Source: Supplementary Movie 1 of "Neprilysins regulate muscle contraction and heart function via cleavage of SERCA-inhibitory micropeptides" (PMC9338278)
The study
The authors raise or lower the level of a peptidase, Neprilysin 4 (Nep4), in Drosophila muscle and heart cells and test how the heart, body wall muscles and calcium handling behave.

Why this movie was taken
It is one of four representative heart recordings (Movies 1-4) of different genotypes. This one is the driver-only control, tinC-Gal4/+ (printed in the frame): it carries the heart-cell driver but no construct that changes nep4. According to the methods, the flies were 1-week-old males, opened as semi-intact preparations in artificial hemolymph with the heart (dorsal vessel) left in place, and filmed with a high-speed camera through a 10x objective. Single greyscale panel; no fluorescent marker is described for these recordings. The recording lasts 30 s; no clock or scale bar is printed in the frames shown. The file has 3001 frames. The orientation of the animal is not stated.

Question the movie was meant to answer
How does the heart of a control fly beat over 30 s, in rate and in regularity?

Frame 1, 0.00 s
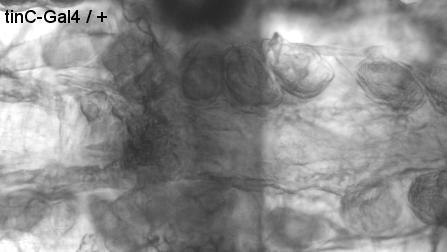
The dorsal vessel of an adult fly lies open in artificial hemolymph, still attached to the dorsal body wall. It is a tube whose wall is made of paired cardiomyocytes, and its two edges can be followed along the length of the preparation. The large rounded cells lined up on both sides are most likely pericardial nephrocytes, which filter hemolymph and do not contract. Fine fibres over the tube probably belong to the ventral longitudinal muscle layer that underlies the adult heart. At one end, a rounded body bulges inward from the wall; it could be an ostial or valve cell, but one frame cannot settle that. The dark band crossing the vessel is probably pigmented cuticle, not a difference in the heart itself.

The fly heart is known to be myogenic: calcium enters the cardiomyocytes, triggers further release from the sarcoplasmic reticulum, and shortens the myofibrils. Pumping calcium back, largely by SERCA, lets the tube refill. Here the tinC driver acts alone, so nep4 is unaltered and the beat serves as the reference for rate and regularity.

The lumen looks wide between its walls, which suits relaxation (diastole), but the phase is provisional until the walls are seen to move.

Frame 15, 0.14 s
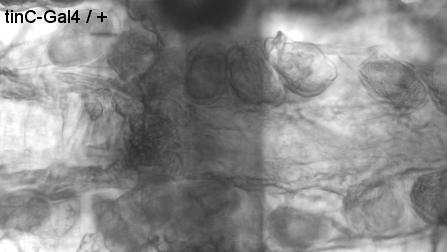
The heart is moving its own wall and the tissue tethered to it, but this interval does not yet contain a clear squeeze of the lumen. The pericardial cells shift along the vessel axis, most quickly in the first 0.05 s and then more slowly, and those near the end with the rounded body travel farther than those at the opposite end. Uneven displacement points to local pull or recoil in the tube and its attachments, rather than drift of the whole preparation. One wall edges slightly outward with its pericardial cells while the other barely moves, so the lumen stays wide. That fits late relaxation better than systole, though the phase remains a guess.

The rounded body also changes shape, becoming more compact, and transverse wall striations beside it grow more distinct. These may be circumferential myofibrils or wall folds, although a focus shift could contribute. The deformation is compatible with an ostial or valve cell, but no opening or closing is seen.

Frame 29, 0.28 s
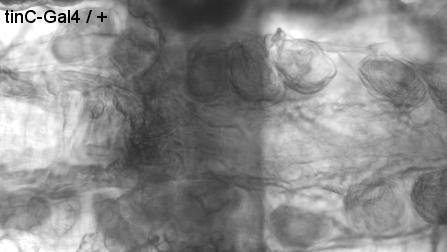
The heart stays relaxed and its wall settles slowly outward, most likely late in diastole. The pericardial cells along one side keep creeping along the vessel axis in the same direction as before, and also move slightly away from the lumen. The adjoining wall follows by a small amount while the opposite wall hardly moves, so the tube widens a little, if at all. The movement is slow and steady, with no inward stroke. Fully lowered calcium would let the myofibrils lengthen, while elastic suspensory fibres (known from other fly preparations) pull the wall out; slow filling with hemolymph could add to this.

The rounded body moves slightly with the wall and its outline becomes less crisp, without visibly opening or closing. The pericardial cell nearest that end looks rounder and sharper, probably because it shifted in depth rather than changed shape. No contraction has appeared in the first 0.28 s, so rate and regularity cannot yet be judged.

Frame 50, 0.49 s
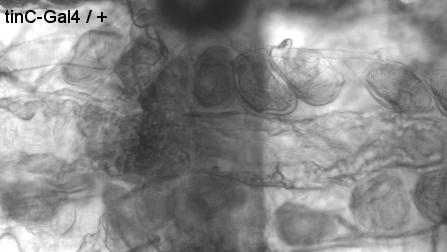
The heart now contracts, the first clear systole of the recording, which supports the earlier reading of diastole. Little changes until 0.35 s; then, within about 0.1 s, the walls close in and pull pericardial cells, mainly on one side, toward the lumen. The cardiomyocytes have most likely released a burst of calcium that shortens their circumferential myofibrils.

The heart and the cells on both sides lurch along the axis by 0.42 s, away from the end with the rounded body, and by 0.49 s have come only about halfway back. At 0.42 s the mid-tube wall is already creased and moving inward while that end is still wide; it then narrows. This lag of about 0.06 s could mean a wave travelling toward that end, although a change in depth, which probably also sharpens many outlines, could mimic some of it.

Creased wall and dark tissue now crowd around the rounded body. This could include closing of a valve, but no leaflets are resolved. The heart is still contracted at 0.49 s, and one beat gives no rate.

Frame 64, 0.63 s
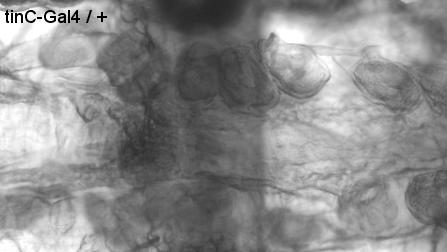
The heart relaxes and refills, completing the first beat. At the end with the rounded body, both walls move apart and the lumen regains width, mostly by 0.58 s; mid-tube, the widening is smaller and harder to trace. Little moves after that. SERCA has probably cleared enough cytosolic calcium for the myofibrils to let go, while stretched wall and suspensory tissue recoil outward.

Pericardial cells on both sides are carried along the axis toward the rounded-body end, passing their resting position by 0.54 s and travelling farthest near that end; one row also moves away from the lumen. This overshoot continues the return that had begun at peak contraction, so the tissue probably recoils while the contraction itself reaches that end and pulls it the same way.

The rounded body re-emerges as a curled outline on the wall, consistent with a valve or ostial cell released from compression, although changing depth also affects its clarity. From onset after 0.35 s, contraction plus relaxation took roughly 0.2 s. Rate and regularity need further beats.

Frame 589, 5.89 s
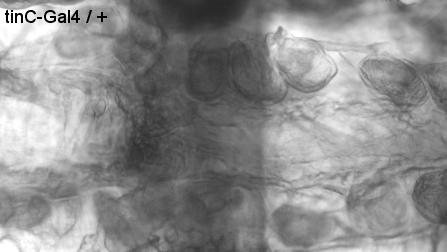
The heart has beaten seven more times by 5.89 s, without a dropped beat, and the beat followed here repeats the pattern of the first. From the first onset, the seven intervals average about 0.70 s (roughly 1.4 Hz): the first two are near 0.66 s, and the next five vary between about 0.63 and 0.74 s. Some of that spread is timing error from the frame spacing; the rest may be genuine pacemaker variation.

At 5.26 s the mid-tube wall is already creased and drawn in while the end with the rounded body is still wide; that end narrows by 5.34 s. This repeated lag strengthens the case for a contraction wave moving toward that end. Most widening is done by 5.42 s, then the cells spring partly back along the axis and creep for the rest of diastole, with no new squeeze by 5.89 s. The long rest probably reflects low cytosolic calcium before the next pacemaker depolarization.

The rounded body hangs as a pouch around systole and becomes a compact ring at rest, suggesting it is tethered to the wall.

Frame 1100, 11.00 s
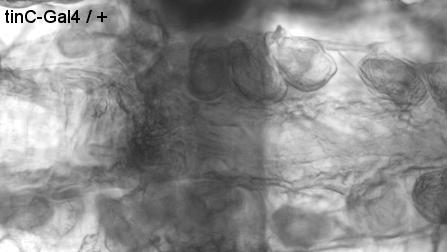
The heart keeps beating and has become slightly faster: eight contractions occur between 5.89 and 11.00 s, and the intervals shorten from about 0.69 to near 0.61 s before settling around 0.65 s, an average of roughly 1.55 Hz. No beat is dropped. The cause of the change is not visible.

The beat followed closely starts from a relaxed wall at 10.37 s. By 10.45 s the mid-tube wall is creased and the pericardial cells are dragged along the axis, while the rounded-body end is still wide. That end narrows by 10.53 s and has largely reopened by 10.61 s, again the order expected of a wave toward that end. The cells then overshoot that way and creep back through diastole, probably as stretched attachments recoil.

The pouch is present while that end is narrow and stands out most as the wall begins to reopen, then rounds into a compact ring. Inflow or wall recoil might bulge a valve flap, but no opening is resolved. By 11.00 s the tissue nearly matches its resting state at 5.89 s, with no visible loss of resting width and no sustained contracture, so cytosolic calcium is presumably low.

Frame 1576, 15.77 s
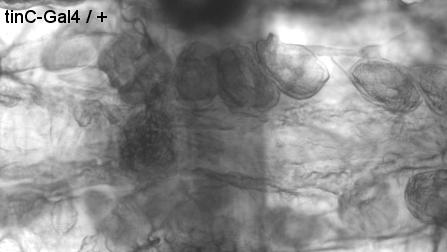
The heart keeps its rhythm with no sign of fatigue: eight more contractions fall between 11.00 and 15.77 s, averaging about 0.64 s apart (1.56 Hz) with none dropped. Between beats the walls and pericardial cells return close to where they rested before, so cytosolic calcium is probably still being cleared fully each cycle.

The heart is now relaxing early. By 15.61 s the mid-tube wall has creased inward while the rounded-body end stays wider; that end narrows by 15.69 s and is reopening at 15.77 s, the same lag as in earlier beats. The pouch already hangs from the wall as that end narrows and persists into early relaxation. A second bulge appears farther along that wall, perhaps just folded cardiomyocyte wall.

Individual intervals range from about 0.60 to 0.70 s, but a long one is followed by a short one, much of which the frame spacing could produce. The average interval is essentially the same as over the preceding five seconds, which fits a steady pacemaker rather than one that speeds or slows.

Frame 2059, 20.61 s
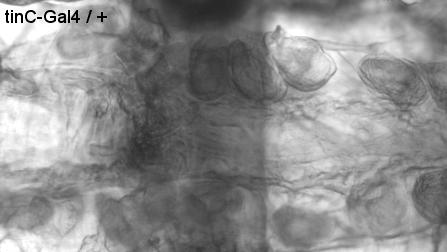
The heart is resting late in diastole after seven more full beats since 15.77 s, and both its resting width and its pattern of contraction are preserved at 20 s. Those beats average about 0.64 s apart (1.56 Hz), with no pause or extra beat. The difference from 15.77 s is mainly one of phase, since the tissue at 20.61 s matches 19.98 s.

The latest beat shows the onset more clearly. At 20.06 s the pericardial cells are already pulled along the axis, away from the rounded-body end, before the mid-tube wall clearly creases at 20.14 s. The rounded-body end narrows at 20.22 s and reopens by 20.29 s. Such early pulling suggests that contraction begins toward, or beyond, the opposite end and travels through the tube, although the starting site is not visible. Quick reopening followed by slow axial creep again fits prompt calcium removal, then passive recoil.

The average interval has hardly changed since about 6 s, which supports a regular rhythm; single intervals of about 0.59–0.68 s are within reach of the frame-timing error.

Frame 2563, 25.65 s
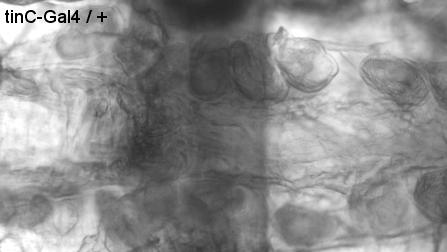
The heart is resting in diastole again after eight more beats, and it reopens to essentially the same width as at 20.61 s, with no sign of weakening or contracture. The beats average about 0.63 s apart (1.58 Hz), marginally shorter than before and within timing error; individual intervals run from about 0.60 to 0.70 s, with none missing.

In the last of them the walls are still nearly at rest at 25.10 s. By 25.18 s the mid-tube wall has creased and the pericardial cells are dragged along the axis while the rounded-body end is only starting to narrow; that end is narrow at 25.26 s and has largely reopened by 25.33 s. The repeated order again fits a contraction wave, followed by rapid calcium clearance and slow elastic settling.

The second bulge rounds up as that end narrows and flattens again by about 25.33 s into the dark fold of tissue that lies along the wall at rest. That favours a fold of shortened wall over a separate lasting structure such as a second valve cell.

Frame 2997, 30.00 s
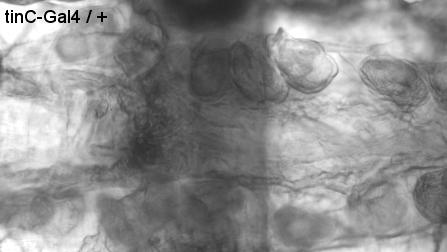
The heart ends the recording with the same beat it began with, and is relaxed again in diastole. The walls rest and creep slowly until about 29.5 s, when axial pulling begins. By 29.68 s the mid-tube wall is creased and the pericardial cells are dragged along the axis; the rounded-body end is narrow soon afterwards and has largely reopened by 29.84 s. Its diastolic width matches 25.65 s, so the cardiomyocytes show no sign of failing relaxation or calcium overload.

Seven contractions have occurred since 25.65 s, about 0.64 s apart (1.57 Hz). Tissue positions at 30.00 s nearly match 29.37 s. Across the whole recording the resting pericardial cells have shifted slightly along the axis, away from the rounded-body end, by under a tenth of a cell length, while the tug of each beat is unchanged in size. The shift probably reflects slow settling of the opened preparation rather than a change in the heart.

The rhythm is now followed beat by beat: after the first five seconds the average interval stays near 0.64 s, so this control heart is regular, apart from the slower stretch at the start.

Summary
The fly heart is a myogenic tube. Calcium released in the paired cardiomyocytes shortens the circumferential myofibrils and narrows the tube; calcium removal, largely by SERCA as known from other work (PMC3789689), and elastic recoil then reopen it. This control heart starts relaxed (0.00–0.28 s), contracts from about 0.35 s and has largely reopened by 0.58 s.

All 46 beats repeat one order. The mid-tube wall creases first, and the end with the rounded body narrows about 0.06 s later, then reopens within another 0.08 s or so. This fits a wave travelling toward that end, probably started beyond mid-tube. Pericardial cells are tugged passively along the axis, first away from that end, then back past rest, and creep through the longer diastole. Resting width is preserved to 30.00 s, with no visible fatigue or contracture; the resting tissue only settles slightly along the axis. Calcium itself was not imaged.

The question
The control heart beats steadily at about 1.5 Hz: 46 contractions, with onsets from about 0.37 to 29.5 s, averaging 0.65 s per cycle, with no dropped beat, long pause or run of extra beats. The first seven intervals average about 0.70 s. Later ones average 0.64 s with a standard deviation of about 0.03 s (5%). Systole near 0.42–0.49 s and relaxation at 5.89, 20.61 and 30.00 s show the two states.

The movie answers rate clearly, and regularity well enough to exclude pauses or gross arrhythmia. Frames spaced about 0.06–0.07 s apart contribute to the measured scatter, so the true beat-to-beat variation is probably smaller and is not resolved. One animal also cannot represent the genotype.

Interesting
1. The heart runs more slowly between about 1.7 and 5 s (intervals up to 0.74 s), after two intervals near 0.66 s, then quickens to 0.61 s by about 8 s and settles near 0.64 s. The pacemaker may be warming under the lamp or adapting after handling, or drifting spontaneously. I am fairly sure of the shift, not its cause. Longer recordings with controlled temperature and illumination would test it.

2. Every beat contracts in the same order, with no reversal in 30 s. One pacemaker region may dominate; adult flies can show periodic retrograde flow in other studies (reviewed in PMC11925464). I am confident of the order but only moderately sure that it is an electrical wave, since the lag is about one frame, axial pulling contributes to the motion, and orientation is unknown. Calcium imaging along a heart of marked orientation, at full frame rate, would test this.

3. The rounded body hangs as a pouch from narrowing into early relaxation, then becomes compact at rest. Paired larval valve cells are likewise round in diastole and elongated in systole (PMC11925464), but here no matching partner is seen across the lumen, so it could also be an ostial cell or folded wall. My confidence in its identity is low. Labelled valve and ostial cells, with tracer beads in the lumen, would separate these.

